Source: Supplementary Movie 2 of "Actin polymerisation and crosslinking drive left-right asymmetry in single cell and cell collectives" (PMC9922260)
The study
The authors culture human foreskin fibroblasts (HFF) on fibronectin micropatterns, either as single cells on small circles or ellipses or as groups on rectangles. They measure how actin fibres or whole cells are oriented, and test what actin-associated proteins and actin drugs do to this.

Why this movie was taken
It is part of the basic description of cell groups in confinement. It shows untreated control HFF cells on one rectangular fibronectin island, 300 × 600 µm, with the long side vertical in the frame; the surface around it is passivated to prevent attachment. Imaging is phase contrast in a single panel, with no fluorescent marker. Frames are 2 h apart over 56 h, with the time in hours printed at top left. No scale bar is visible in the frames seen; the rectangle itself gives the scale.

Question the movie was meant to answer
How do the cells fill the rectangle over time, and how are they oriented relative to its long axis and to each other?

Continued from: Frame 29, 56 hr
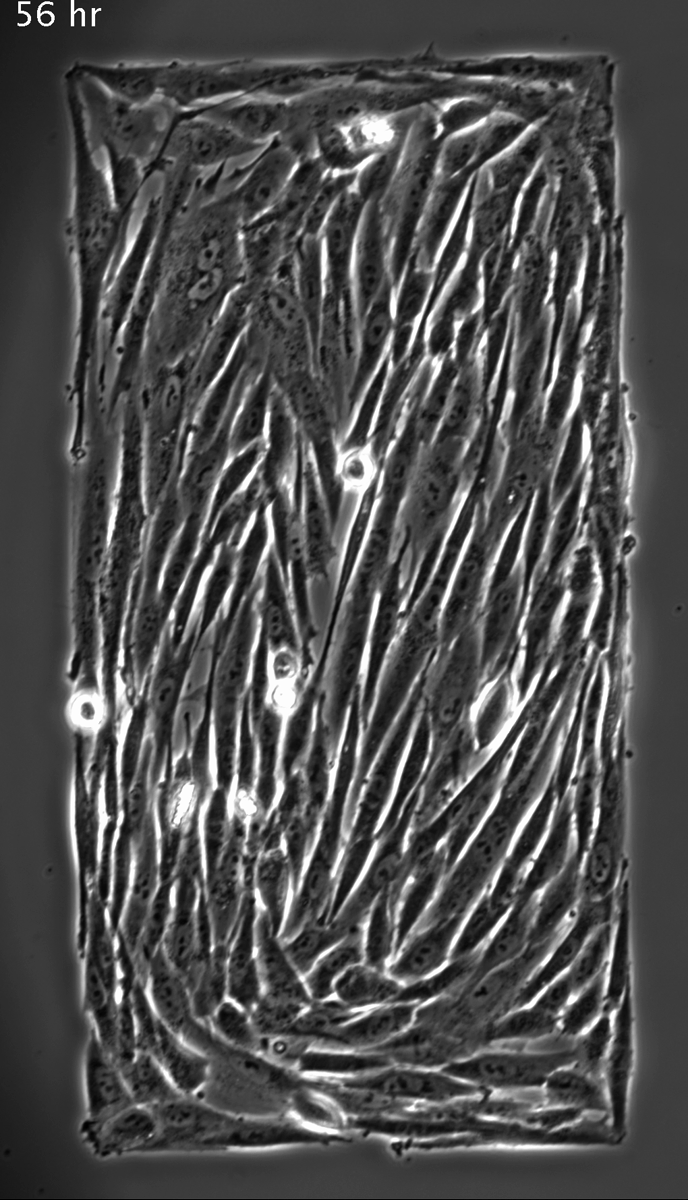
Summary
Fibroblasts grip fibronectin, crawl with actin-driven lamellae and stretch between adhesions by contractility. Their adhesions end at the island border, which probably guides the outermost cells, while contact and crowding pass alignment inward. At 0 h a few dozen well-spread cells covered about 60% of the fibronectin, and the interior had a weak crosswise bias, about 80° from the long axis. Until about 16 h they mainly spread and redistributed, with a patch leaning up to the right and a lengthwise band on the right that later shrank. Order was lowest at 16–24 h, when the crosswise bias had faded and differently leaning groups cancelled. Rounded, probably mitotic cells became frequent from 20 h, with peaks at 34, 42, 46 and 54 h, and density rose. Oppositely leaning groups formed an upper chevron until about 32 h. Coverage reached about 90% by 28 h and stayed at about 95% or more from 30 h. By 38 h slender spindles had closed the central opening and formed a broad, steep domain. Gaps still opened and closed, often near rounding cells. From 44 to 54 h the lower cells bent into a bowl. By 56 h the sheet had a dominant up-right lean, crosswise cells along both short edges and residual mismatches.

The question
The movie answers partly. Filling is clear: cells spread and migrate, probably divide, and turn sparse coverage (0 h) into a nearly confluent sheet, with temporary reversals. Orientation is also clear on this island. Neighbours become parallel over growing domains (30, 38, 48 h); cells along the long borders lie lengthwise from the start, and those along the short edges mostly crosswise. The interior axis swings from crosswise to 11–20° from the long axis, always up to the right, from 38 h on (17° at 56 h). Agreement between local axes, where 1 is perfect, goes from about 0.4 at 0 h through 0.14 at 16 h to 0.94 at 56 h. A small opposite wedge remains left of the midline. The authors describe this movie as left-right asymmetric alignment, and the steady lean agrees with that. One island cannot by itself separate a built-in bias from domains that happened to win here; that needs many islands.

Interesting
1. Orientation mismatch collects inside the lower bowl (48–56 h), where compact cells and a granular, possibly dying, clump appeared. Conflicting border directions may create a defect that concentrates stress or cell loss. The mismatch is clear; the link to death is weak, and local division could also pack cells there: fibroblasts on ridges that impose +1 defects become denser at these defects without net inward migration (PMC10372565). Map orientation fields across many islands with division and caspase reporters and traction microscopy.

2. One broad cell in the upper left can be followed throughout by its two unequal nuclei, clear from 2 h to 56 h. It turned from crosswise to an up-right slope with its neighbours by about 12 h, never visibly divided, and stayed broad while slender spindles packed around it. A second binucleate cell, right of centre (40–46 h), lay near a cell that had rounded at 38 h, so it may have failed cytokinesis. Such cells may be senescent or polyploid and resist later packing. I am fairly sure of the first cell's identity, unsure of its state. Test with membrane and DNA labels plus senescence markers.

3. Some rounded cells keep tethers, and one at 52 h was drawn out along its neighbours' axis. In other cells, daughters respread along retraction fibres into their mother's footprint (PMC7614879), so these fibres may preserve orientation through division here and help order recover after bursts. This is tentative because 2 h sampling hides daughters. Image chromatin and membrane every few minutes, and cut the fibres by laser.

